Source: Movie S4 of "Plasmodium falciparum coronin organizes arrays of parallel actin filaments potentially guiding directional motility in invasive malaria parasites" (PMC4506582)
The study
The authors purify the N-terminal beta-propeller domain of the malaria parasite's coronin (PfCor-N, residues 1-388), test in vitro how it interacts with actin filaments and phospholipids, and locate the protein in blood-stage parasites.

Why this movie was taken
It is a cell-free assay with purified proteins. Rabbit skeletal muscle actin, partly labelled with Oregon Green (about one third), polymerises in a flow chamber with PfCor-N present (0.1 µM in the matching figure; actin is given as 1.5 µM in the methods, but the figure legend lists 2 µM actin with 1 µM labelled actin). TIRF microscopy shows labelled actin near the glass as bright on dark grey; PfCor-N itself is not labelled. This is one zoomed single-panel view; actin alone and actin with fimbrin were filmed separately for comparison. The printed clock runs from 0 to 572 s over 45 frames, about 13 s apart (methods say 15 s). A scale bar is drawn, but its length is not stated for this movie.

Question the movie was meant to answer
When actin assembles with PfCor-N present, how do filaments grow and arrange relative to one another, and in which directions do their ends elongate?

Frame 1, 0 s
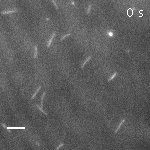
Purified rabbit muscle actin is assembling here with the unlabelled propeller domain of parasite coronin, PfCor-N. ATP-actin monomers nucleate slowly because dimers and trimers fall apart, but once a stable seed exists it elongates readily. From other work, the barbed end adds subunits roughly ten times faster than the pointed end, so the end that advances reveals a filament's polarity. A protein that crosslinks filaments side by side could align them, and the growth directions of their ends would then show whether partners lie parallel or antiparallel. PfCor-N is invisible, so its action must be read from the actin.

The reaction is already past first nucleation: about a dozen short filaments lie near the glass, mostly well separated and of broadly similar length, suggesting they nucleated within a fairly narrow interval. They are nearly straight, as expected for actin much shorter than its persistence length of about 10 µm. Fuzzier ones are probably fluctuating or only partly within the evanescent field. Two filaments meet at an angle, but one frame cannot separate contact from chance overlap. One shorter filament is brighter, perhaps an early pair or simply closer to the glass. The intense round spot is probably an actin aggregate. There is no clear bundling yet, and polarity cannot be assigned until the ends grow.

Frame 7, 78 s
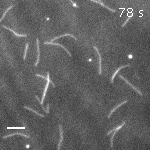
Filaments are elongating and beginning to pair side by side. Several single filaments have roughly doubled in length, so monomer is still abundant, and more have nucleated or settled near the glass. Because they swing and bend between frames, they are only loosely held there and can meet by diffusion.

In the lower-left group, two filaments touch at their upper ends by 13 s, share a brighter stretch with splayed tails by 26 s, and form one straight rod by 39 s. This zippering, which persists as the rod lengthens, points to many weak crosslinks, probably made by PfCor-N. The rod also gives a first polarity clue: from 39 s only its upper end advances while its lower end stays put, and it is about twice as bright as a single filament right up to the advancing tip. Both members therefore probably grow from barbed ends facing the same way.

Contact alone is not enough: the upper two filaments meet, separate and meet again without zippering, another filament merely crosses the rod, and two at lower right only touch at 78 s. The bright early filament now carries a dimmer, curved extension, strengthening the idea that it was a pair, with one member probably outgrowing its partner.

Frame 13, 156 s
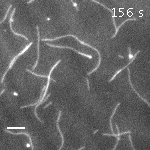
Bundling now proceeds by capture as well as growth. The clearest case is at the left: the short filament gains a much longer partner between 104 and 117 s, too fast for elongation, so that partner probably diffused in. The strands partly splay at 130–143 s, then compact into a thick bundle by 156 s, as expected if weak crosslinks, probably PfCor-N, release and rebind. The doubled stretch also advances down the longer filament while its upper end stays put, suggesting that the shorter member is growing along its neighbour.

The central rod keeps lengthening at its upper end only, still doubled to the tip. Its own lower end does not move; the strands that appear below it are captured filaments, not growth of the rod. The bright early pair at the right extends only at its right end, by its longer member's barbed end, while its doubled stretch of about 4 µm does not lengthen.

The lower-right filaments open into a cross, so that contact did not zipper. The upper two also separate despite repeated contact. One overlaps end to end with the arc beside it by 143 s; the other gains a doubled stretch near its right end from 130 s, and a bright particle sticks to that tip by 156 s.

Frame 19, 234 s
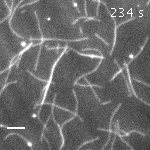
Polymerisation and capture continue together, and the central bundle now strengthens the case for parallel packing. Its upper tip advances by about 0.7 µm per frame, close to single filaments, while its thick lower end stays where it was and the thin tail below gains little length. A third strand lies against the pair by 195 s, peels partly open and closes again by 234 s, consistent with reversible PfCor-N crosslinks. The upper limit of this tripled stretch also advances, some 4–5 µm behind the tip, so all three members probably have barbed ends facing the same way.

The pair carrying the bright spot behaves alike. Its right end grows past the spot, which stays put as a natural mark, and the new length is about twice as bright as one filament, while the left end of the doubled stretch does not move. The bright early pair farther right still extends only at its right end, by a single strand. Its shorter member no longer grows, perhaps because its end is blocked, so it says little about polarity.

The long arc comes apart into the two filaments that had overlapped end to end. More filaments appear, new pairs align at the right, and the upper-left filaments rejoin, so monomer is not yet exhausted and crowding creates more encounters.

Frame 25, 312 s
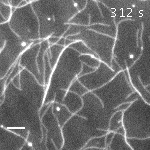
Two bundles now extend steadily by growth at one end, strengthening the case for parallel packing. The central bundle's upper tip keeps advancing while its lower thick end hardly moves, and it stays at least doubled in brightness almost to the tip, so at least two barbed ends are probably adding monomer together. After that tip reaches the crossing filament at 286 s, the bundle bends over along it by 299 s, as if zippering with it; the thin strand beyond the kink could be a captured neighbour rather than new growth.

The pair carrying the bright spot advances at its right end in every frame and the new part remains about twice as bright as a single filament. The left end of its doubled stretch stays in place, and by 312 s it lies splayed free of its neighbours, still without lengthening. An antiparallel member growing at its barbed end should have pushed that end leftward, so co-directional growth is the better reading here too.

Capture also continues. At the right, two filaments meet and form one long line between 247 and 260 s, too fast for elongation, by overlap or annealing. The splayed strands beside them largely close, while the left bundle still frays, so crosslinks remain reversible as bundles link into a network.

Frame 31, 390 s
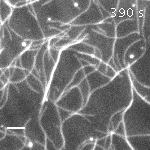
Network linking now dominates, while growth continues at ends that remain free. The central bundle stays a smooth arc until about 351 s. Its upper arm then frays into several strands pointing the same way and, by 377 s, lies along the crossing filaments with a sharp kink behind it. Zippering through PfCor-N crosslinks probably straightens this arm and concentrates the bending at the kink, though filaments may also have broken there. The ends clustered at its tip fit parallel packing, but captured filaments could also supply them. The bundle has pulled clear of the thin strand beyond its earlier tip, supporting a captured neighbour rather than growth.

At the right, the lower bundle joins the vertical one between 312 and 325 s, too fast for elongation, making a branched cable. The pair with the bright spot meets the long filament by 325 s; a thick stretch then lengthens along that filament, by continued growth or further capture. With so many junctions, new polarity assignments are less secure.

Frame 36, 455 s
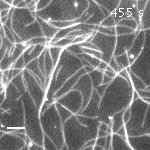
The filaments are now a crosslinked network that still remodels, with junctions both forming and failing. Left of the central bundle's kink, a bright hub gathers several filaments and is joined to the kink by a short strand from 416 s. The upper arm, frayed at 390 s, closes into one thick rod by 403 s, reopens at its tip, and reaches further along neighbouring filaments by 442 s, as reversible PfCor-N crosslinks would allow.

The thick lower part also extends past its bright spot into the former thin tail by 455 s. Strands lie open beside that tail until 429 s, and several micrometres of it brighten together by 442 s as they close in. That is the mark of zippering rather than of an end adding monomer step by step, although a contribution from an antiparallel member cannot be excluded.

At the right, the long diagonal link comes apart between 403 and 416 s, through breakage or release of overlapping ends. Nearby, the vertical bundle pushes its upper end past the crossing in successive frames, probably by elongation. Two short strands above the bright-spot pair zip into a compact rod by 455 s, so bundling still continues.

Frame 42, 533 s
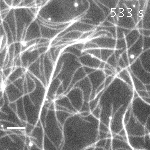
Filaments still elongate while their neighbours are gathered into cables, and the clearest polarity evidence now comes from a small bundle. The compact rod above the bright-spot pair extends its right end in nearly every frame while its free left end stays almost fixed, and it stays bright over most of the new length. Both members probably add monomer at barbed ends facing the same way, as in a parallel pair. The right vertical bundle's upper tip advances at a similar pace, so monomer is not yet exhausted.

Zippering also continues. The hub beside the central bend draws out into a thick cable along neighbouring filaments. Its link to the bend is no longer clear by 533 s, as the sharp kink relaxes into a curve, so that link may have held the kink. Below the right junction, several strands with ends pointing the same way gather together.

At the central bundle's lower end, a strand diverges from the tail from about 507 s and reaches further by 533 s. This could be splaying, or an oppositely growing member, so mixed polarity there remains possible.

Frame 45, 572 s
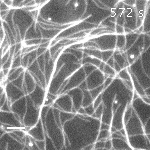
Zippering outpaces end growth as the movie closes, gathering actin into long, curved cables. The central bundle's upper arm, still frayed at 533 s, becomes a smooth strand reaching the vertical filaments by 546 s and a thick cable beyond them by 572 s. That first extension is too quick for elongation, so its members probably aligned with each other and with captured neighbours through PfCor-N crosslinks. Below the bright-spot pair, two strands still bowed apart at 559 s likewise close into one straight rod by 572 s.

The strand diverging at the central bundle's lower end thickens into a bend joined to the neighbouring hub, which favours lateral joining over opposite growth without excluding it. The compact rod stays doubled until 559 s; by 572 s its left half fades to about one filament's brightness with wavy strands beside it, while its right half stays doubled. Its members have probably peeled apart on one side, which shows reversible crosslinks but does not change their polarity. At lower right, a free end still advances upward, so growth has not stopped. Overall, co-directional growth in several bundles favours parallel packing, but mixed polarity remains possible in the dense network.

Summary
ATP-actin monomers nucleate, elongate and are gathered into cables, probably by weak PfCor-N crosslinks between filament sides. At 0 s about a dozen short, nearly straight filaments lie mostly apart. By 39 s the first group has zippered into a straight rod, and by 78 s several single filaments have roughly doubled in length. From 104 to 156 s diffusing filaments are also captured, faster than growth could supply them, and bundles splay and compact again. Until about 312 s the central bundle and the pair with the bright spot extend only at one end. From 325 s junctions link bundles into a network that keeps remodelling: a link opens at 403–416 s, and a kink relaxes by 533 s. At 546–572 s zippering draws filaments into long, curved cables, while some free ends still advance, so monomer is not exhausted. PfCor-N is unlabelled, so its role is inferred, but the actin-alone movie supports it: at similar total filament length, about 3% of filament length there is doubled, against about 10% in the full field with PfCor-N.

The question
Largely answered for the bundles that can be followed. Filaments elongate while aligning side by side, and their ends advance the same way. The central bundle grows only at its upper end from 39 to 286 s, about 0.7 µm per frame, doubled in brightness to the tip, with a fixed lower end. A third member joins at 195 s, and its upper end then advances behind the tip. The bright-spot pair grows only rightward, still doubled, while the left end of its doubled stretch stays put (156–312 s), and a compact rod grows mainly rightward at 455–533 s. Barbed ends therefore probably face one way: parallel packing. In the antiparallel fimbrin movie the bright stretch instead lengthens at both ends. Limits: single ends inside bundles are not resolved, a blocked end would hide an antiparallel member, and after about 390 s capture mimics growth.

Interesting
1. Contact does not always produce bundling. The upper two filaments meet and part repeatedly by 156 s, and the lower-right pair opens into a cross. Zippering may need a shallow angle, enough bound PfCor-N or matching polarity. The observation is firm, the cause a guess. Polarity-marked filaments, scored by meeting angle, would test it.

2. Bundles fray, re-close and bend smoothly, and a sharp kink relaxes by 533 s. Short-lived crosslinks may let filaments slide or peel apart. I am fairly confident of reversibility, less so of sliding. Labelled PfCor-N would give its dwell time; marked filaments would reveal sliding.

3. Ends keep advancing in bundles, including at 455–533 s, so PfCor-N probably does not fully cap barbed ends here. Single filaments also lengthen at similar rates in the full-field PfCor-N movie (about 0.7 µm per frame) and with actin alone (about 0.6), so strong slowing is unlikely. Moderately sure: the actin concentrations may differ, and the full-field copy prints 10 s per frame rather than 13, so absolute rates are uncertain. Matched PfCor-N doses would test it.

